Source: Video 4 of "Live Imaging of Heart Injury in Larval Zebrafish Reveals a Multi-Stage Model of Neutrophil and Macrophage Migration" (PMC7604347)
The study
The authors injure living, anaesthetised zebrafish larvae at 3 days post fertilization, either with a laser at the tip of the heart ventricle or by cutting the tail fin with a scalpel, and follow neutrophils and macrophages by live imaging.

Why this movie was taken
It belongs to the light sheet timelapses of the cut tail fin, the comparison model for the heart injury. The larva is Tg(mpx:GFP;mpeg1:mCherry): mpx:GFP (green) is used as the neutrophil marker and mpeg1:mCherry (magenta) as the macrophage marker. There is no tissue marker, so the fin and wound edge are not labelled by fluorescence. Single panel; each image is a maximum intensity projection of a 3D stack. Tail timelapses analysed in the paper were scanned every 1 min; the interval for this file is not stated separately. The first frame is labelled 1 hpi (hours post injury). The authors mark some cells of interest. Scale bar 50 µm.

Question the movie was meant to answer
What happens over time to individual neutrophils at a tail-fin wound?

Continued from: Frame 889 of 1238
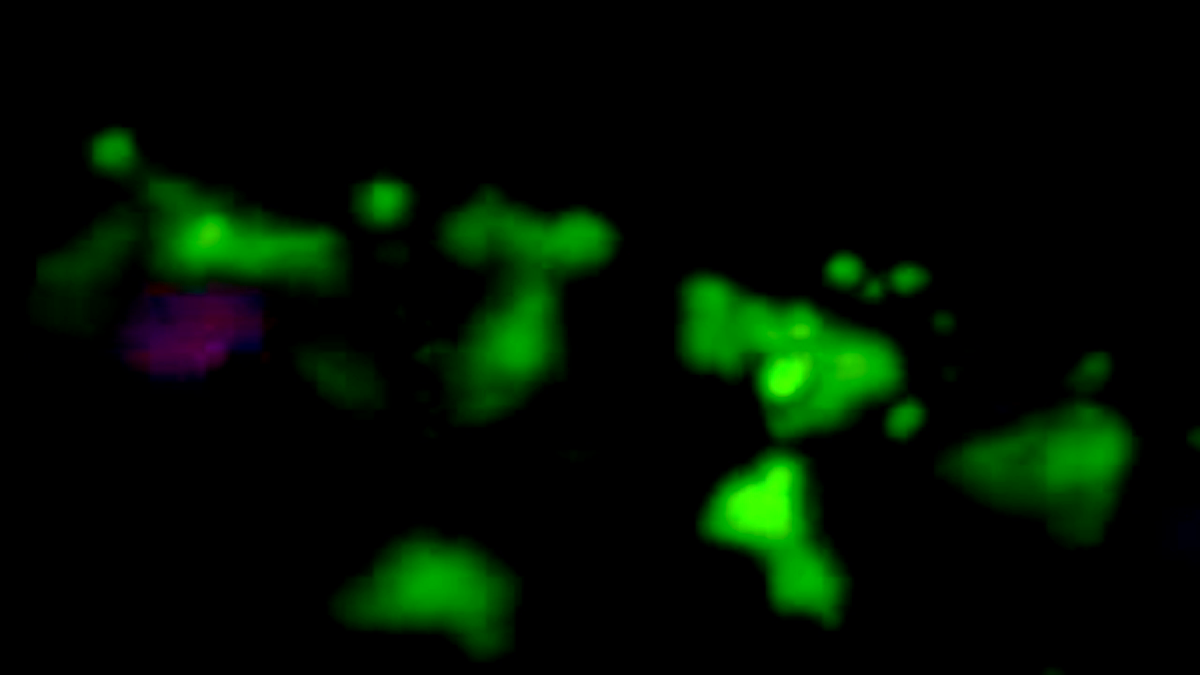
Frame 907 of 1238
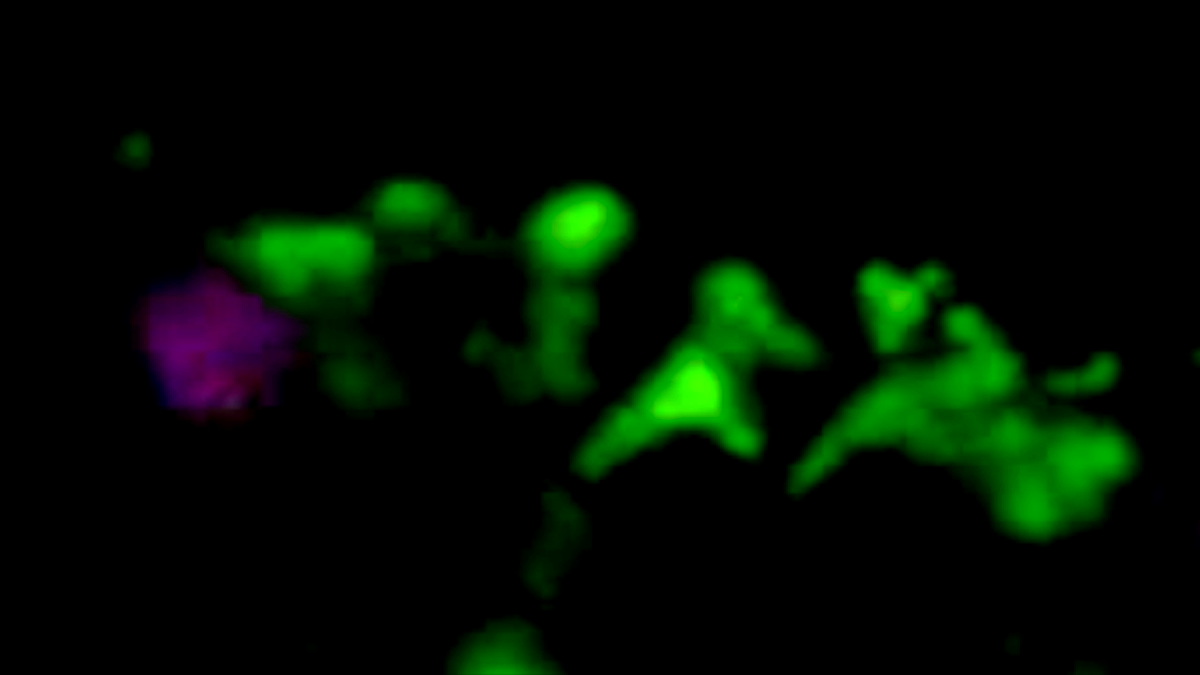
The macrophage at the second site gives the clearest sign yet of possible uptake. Midway it cups around a small GFP body, then shows a dark hollow in its place, and by the end is broader and brighter with no visible GFP inside. This fits engulfment followed by quenching of GFP in an acidifying phagosome, but a fragment passing above or below and leaving could look the same.

At the newest debris, the swarm loosens and re-forms. The very bright neutrophil merges visually with others into a large lobed mass, which rapidly gives way to a forked cell beside a dimmer branched one. The bright spot in the earlier cluster cannot be followed, so neutrophil uptake remains unproven. Debris beads persist outside the mass until neutrophils from the far side extend among them, one with a long pointed process.

Between the two sites, a nearly stationary T-shaped neutrophil ends with a bright round head above a thin, dim stalk. It may be starting to break up, or another cell may overlap it.

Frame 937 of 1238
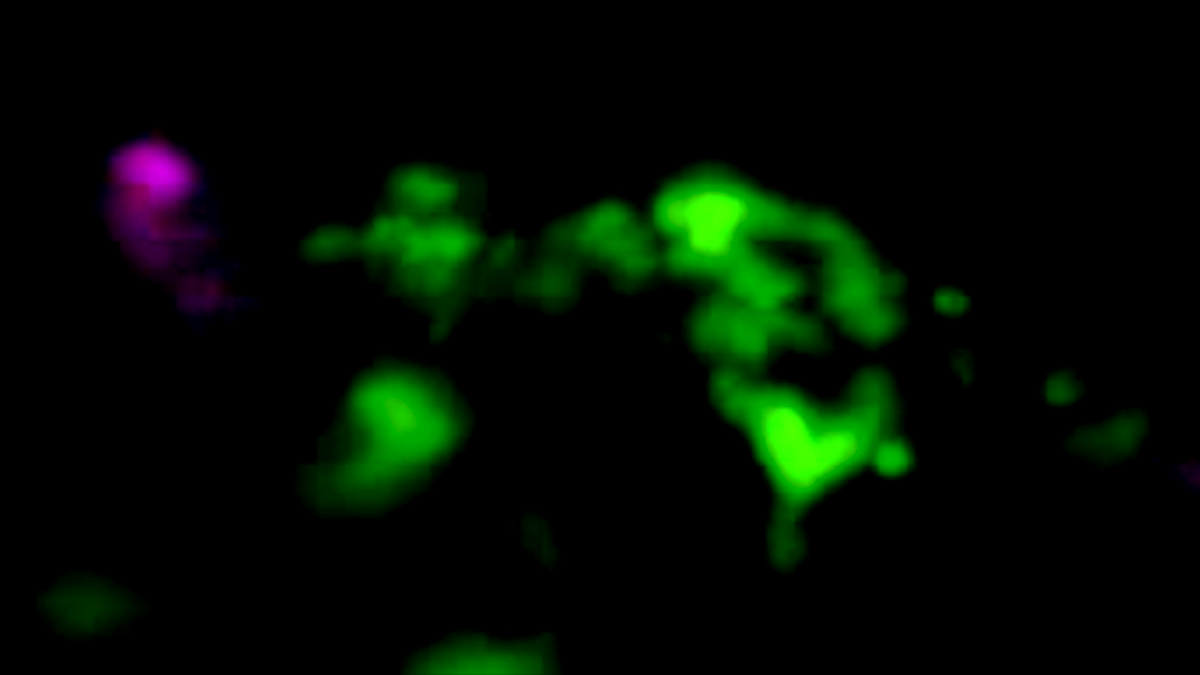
The neutrophil swarm shifts from the newest debris into the tissue between it and the second death site, roughly where the first marked neutrophil broke up. One bright cell crawls out of the group while others pack into a branched cluster, which then opens into an arch above a V-shaped neutrophil. This rapid exchange fits short-range attraction among motile cells, though projection overlap exaggerates the contacts. Only a few small, dim GFP pieces remain at the newest debris, consistent with gradual breakdown or removal. One round bead, first isolated, ends against the V-shaped neutrophil, but contact does not show uptake.

The T-shaped neutrophil probably was not breaking up: its head and stalk separate, then a fuller, lobed body occupies the same place, so overlapping cells explain it better.

The macrophage briefly shows a tiny GFP speck inside its outline, modest support for uptake, and later cups around neutrophil signal. It then becomes a compact, bright body with a trailing tail, displaced from its former place and without visible GFP, suggesting it has resumed migration.

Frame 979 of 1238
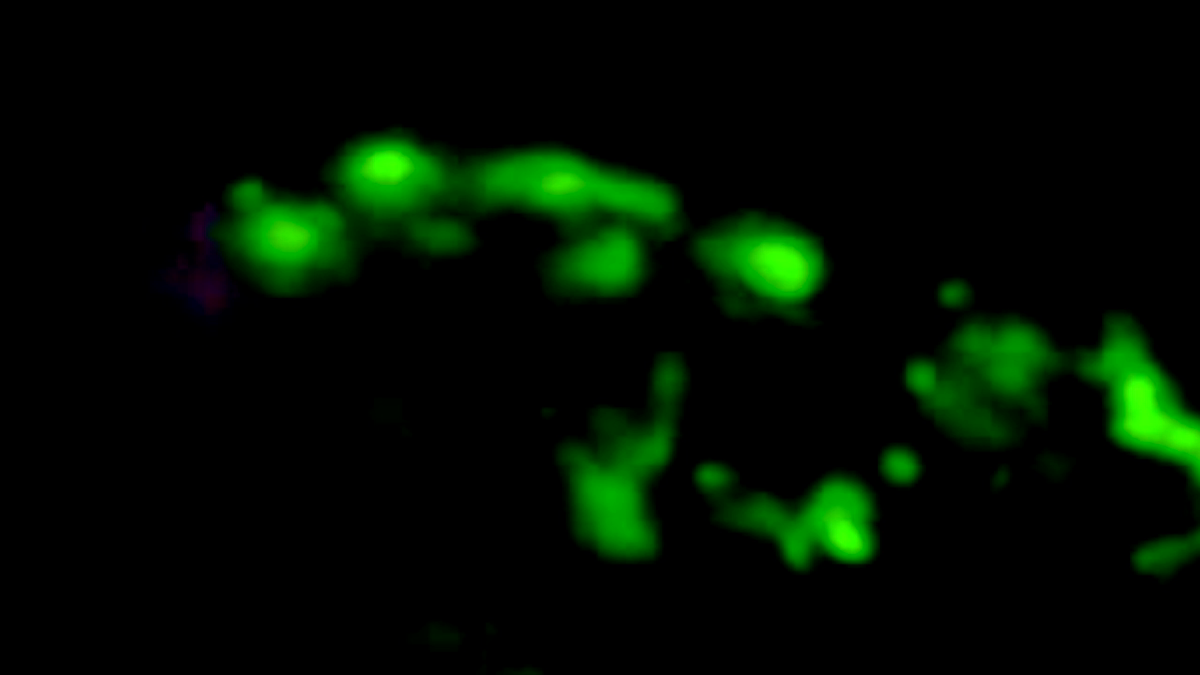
The neutrophil swarm spreads out instead of settling on debris. Its packed cluster gives way to long, crawling cells, re-forms, briefly opens into arches around a dark gap, then ends as a row of mostly separate, rounded or elongated neutrophils reaching back to the macrophage. Such fast turnover suggests brief, shifting attraction; the gap could be an unlabelled object, but the arches do not last. Other neutrophils pass below, and some look broad and smooth, probably from defocus rather than death.

The round GFP bead that touched the V-shaped neutrophil stays in place after that cell leaves, so that contact did not remove it. A smaller bead also persists. By the end a dim, mottled neutrophil spreads beside these remnants and a bright one arrives at the far side, so the debris may still attract cells.

The macrophage did not keep migrating, as I had suggested: it broadens and reshapes locally among passing neutrophils, then fades to faint mCherry remnants. Since its signal has recovered before, thinning or leaving the imaged depth is likelier than death.

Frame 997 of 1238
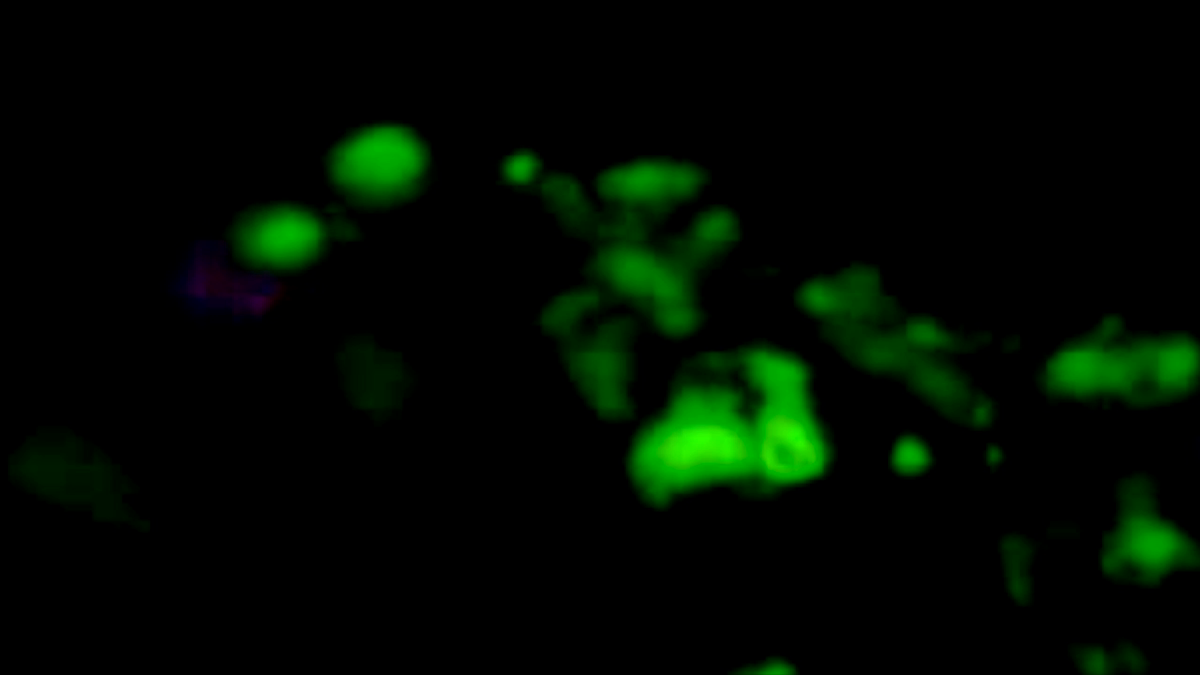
The neutrophil swarm moves again, leaving the row by the macrophage and crowding between the two death sites. Stretched cells interlace, briefly form a chain toward the newer debris, then give way to two bright, broad neutrophils side by side. This still fits short-lived attraction among crawling cells. One of the bright pair shows a dimmer centre ringed by GFP, perhaps a vacuole or phagosome, though overlapping cell edges could produce the same ring.

The round GFP bead and its smaller companion stay in place throughout, so repeated neutrophil visits have not cleared them. The mottled neutrophil signal beside them breaks into lobes and branches, then becomes a dim, elongated strand; migrating cells overlapping there explain this at least as well as fragmentation.

Two neutrophils near the macrophage become smooth ovals without protrusions. They may be pausing or starting to die. The macrophage's mCherry partly recovers, then fades again, which weakens the case for its death.

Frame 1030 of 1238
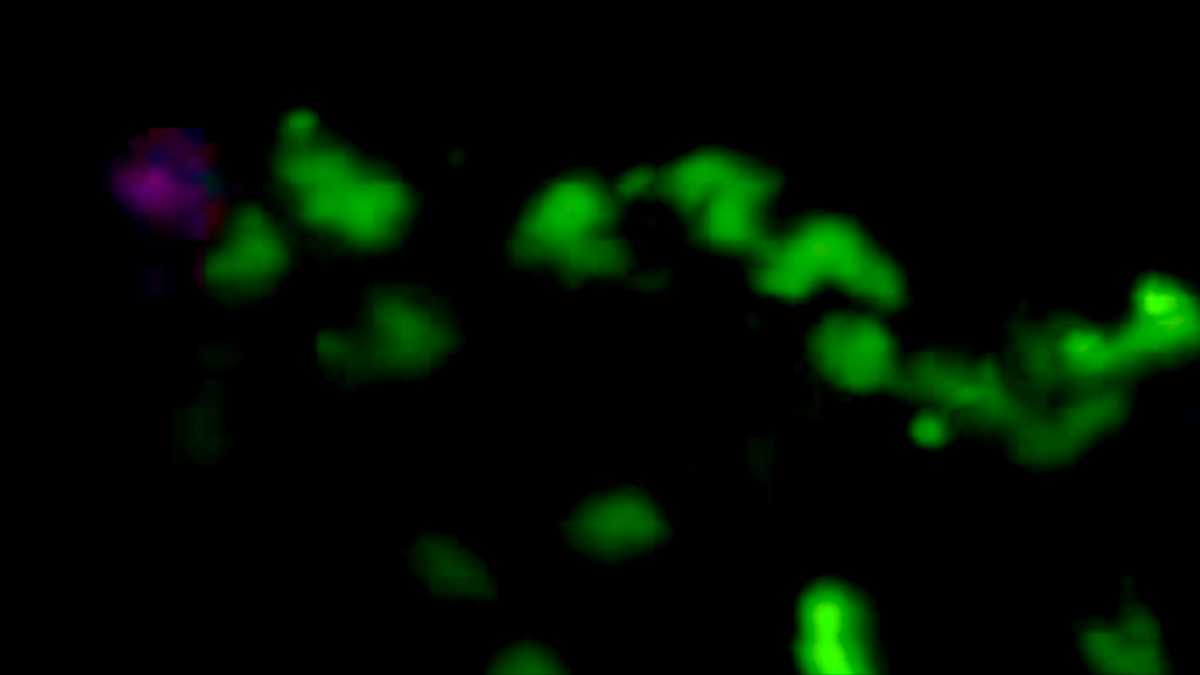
The neutrophils swarm back onto the newest debris, then disperse again. The bright pair between the death sites breaks up, and branched cells crowd around the round GFP bead. They build a dense, lobed mass, hold it briefly, then loosen into a chain of mostly separate cells reaching back toward the macrophage. This larger but still transient gathering fits short-lived attractant relay among neutrophils, possibly LTB4 as in other wounds, though none is measured here.

A bead still lies at the swarm's former edge, slightly displaced, so the crowd probably nudged it without clearing it. Its smaller companion is no longer distinguishable and may have been taken up, broken down or hidden. Midway, one neutrophil forms a ring around a dark gap, but this too is short-lived.

The smooth oval neutrophils were probably pausing, not dying: one soon appears to stretch out, and lobed cells later occupy their area. The macrophage's mCherry recovers as it becomes compact and then shifts slightly, further evidence that it survived. Neutrophils touch it, but no GFP is clearly inside.

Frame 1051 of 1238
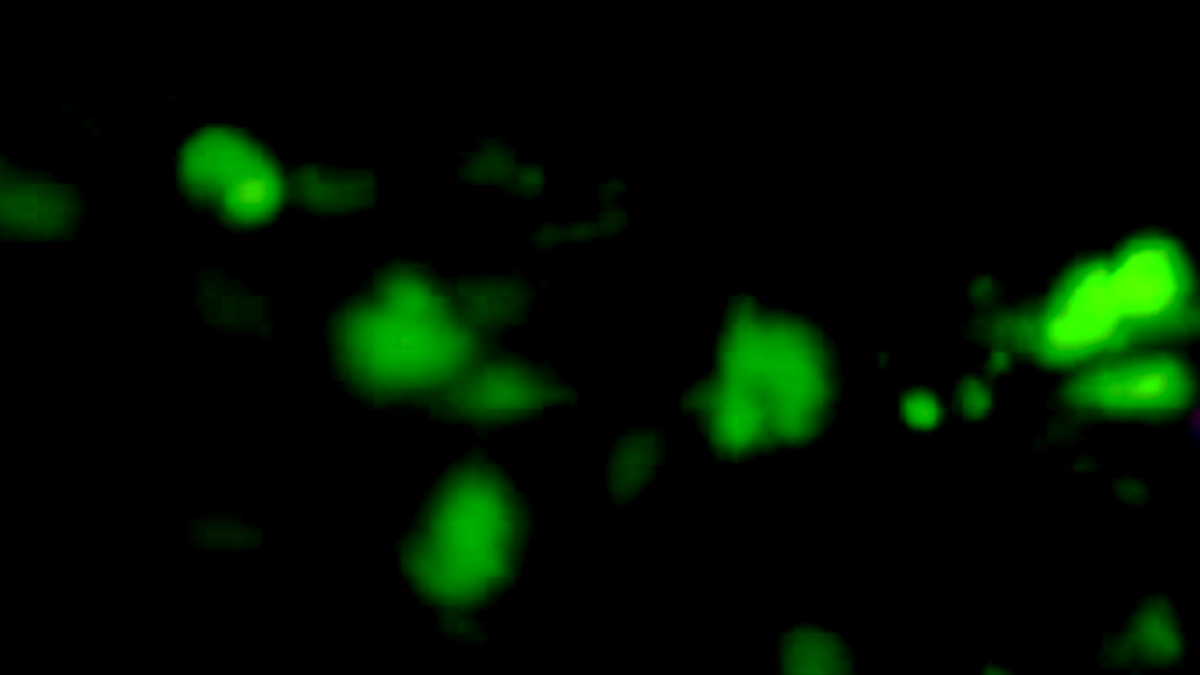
The neutrophil chain comes apart, and single cells again do most of the moving. One bright neutrophil crawls in from below, stretches into a long, bent body beside the newest debris, then apparently rounds into a broad, lobed cell. This is consistent with protrusion followed by contraction, and with continued local attraction. Other neutrophils branch and regroup on the debris's far side, ending as two bright, elongated bodies, while those along the rest of the chain break into dim, separate shapes.

The bead persists through this traffic, and a smaller piece reappears beside it, so its companion was probably hidden by the swarm rather than cleared. Two small GFP bodies remaining once the crowd thins again indicate slow, incomplete removal.

The macrophage's mCherry disappears early and does not return here. Broad, blurred GFP, probably out-of-focus neutrophils, covers its place, then a compact, two-lobed GFP body stays nearby. The macrophage may have left the imaged depth; neither its death nor uptake is shown.

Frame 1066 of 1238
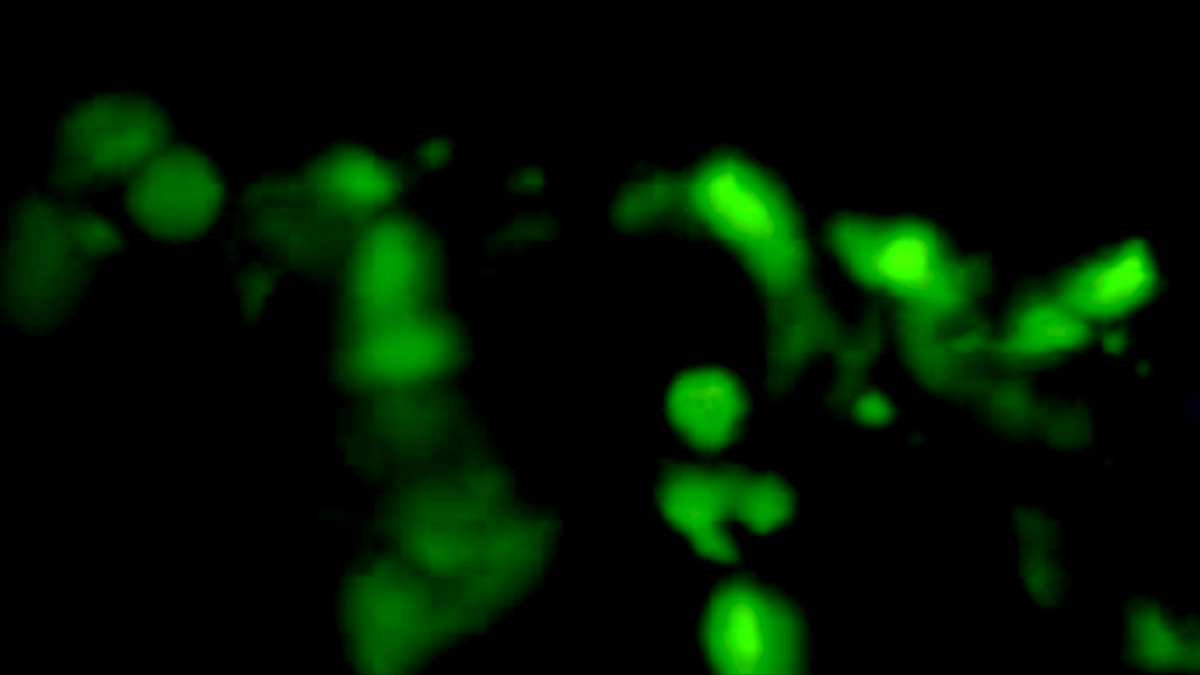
Neutrophils converge on the newest debris once more, then begin to part. The broad, lobed neutrophil beside it gives way to a bright rounded head joined to a dimmer stalk, with a hollow-centred shape alongside. Two bright neutrophils then overlap into an arch over the bead, and by the end they separate, each trailing a dim tail. This looks like active crawling, with bodies contracting while rear processes lag, though a tail may belong to a second cell. Below, neutrophils round up, fork or become oval, without clear fragmentation.

The bead briefly bears a thin process, probably part of a passing neutrophil, and ends smaller and slightly displaced beneath one of the tails. Its companion fades from view, so it may be broken down, taken up or hidden again.

Near the macrophage's former place, the two-lobed GFP body resolves into two round spots within a broader, dim outline, then a smooth sphere beside dimmer cells. Engulfed pieces or overlapping, rounded neutrophils could both explain this. No clear mCherry returns, so macrophage clearance is not shown here.

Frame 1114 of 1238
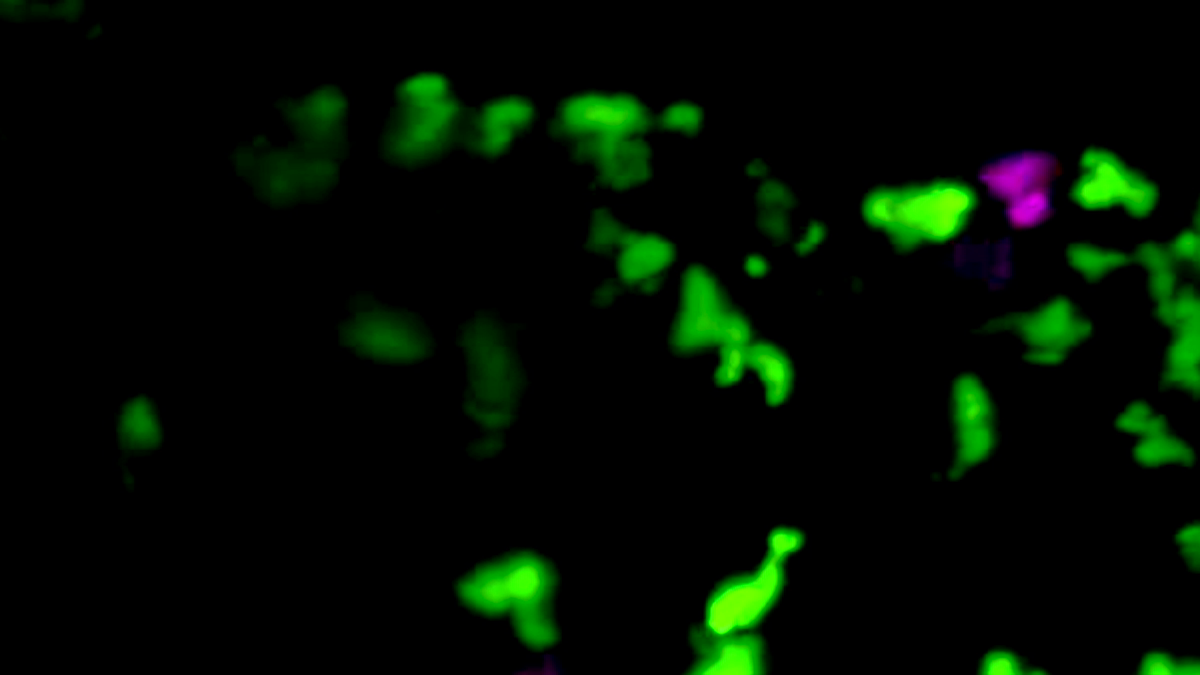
Neutrophils keep crawling through and around the newest debris without settling into one lasting swarm. They stretch into long and branched shapes, briefly crowd near the round GFP bead, then spread into a loose arc with other cells below. The late apparent shrinkage is the view widening, not cells losing volume.

The bead outlasts another round of contacts: a neutrophil covers or adjoins it, then it is exposed again as a compact piece. Its persistence supports slow, incomplete removal and some retained cytoplasm.

Two very bright neutrophil bodies on the debris's far side merge visually into an angular mass, then a compact, two-lobed form. They may be one cell contracting or two overlapping. The widening view reveals a two-lobed macrophage nearby, so its appearance is not evidence of recruitment. They remain distinct, with no clear GFP inside the macrophage.

Near the other macrophage's former place, the smooth sphere dims and disappears while tapered neutrophils occupy the area. Overlapping live cells now seem likelier than the engulfed pieces I considered, though loss of focus or breakdown remains possible.

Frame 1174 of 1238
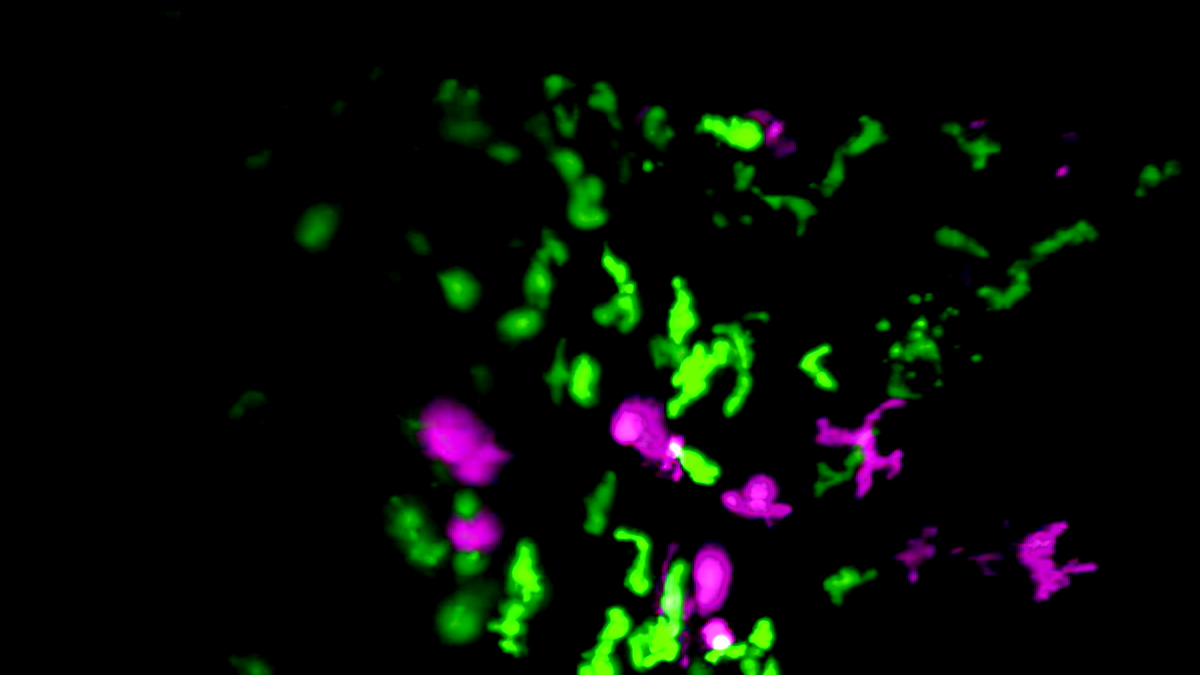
Neutrophil breakdown is not confined to the three marked cells. As the view widens, a fourth patch of round GFP beads comes in, already fragmented. A thin macrophage piece first caps GFP at its edge, and dimmer, holed neutrophil shapes later spread among the beads, probably visitors. The beads resemble those left by the marked deaths, but this death itself was not seen. A larger macrophage then reaches the patch's near side and ends thinly branched, perhaps probing the tissue, without clearly covering the beads.

Dozens of neutrophils and several macrophages now share the field, so the earlier scarcity of macrophages partly reflected the magnified view; recruitment cannot be judged from this. Macrophages away from the patch change from a broad, lobed mass to rounder bodies, some with bright interiors. One bright neutrophil stays pressed to a macrophage for a while, and intense GFP–mCherry overlaps appear at macrophage bodies. These fit uptake or overlap in depth, and some may be single cells carrying both reporters, which occur in this double-transgenic line.

The very bright neutrophil and two-lobed macrophage stay paired, with brief overlap but no clear transfer of GFP. A small bead near them, probably the old one, still persists.

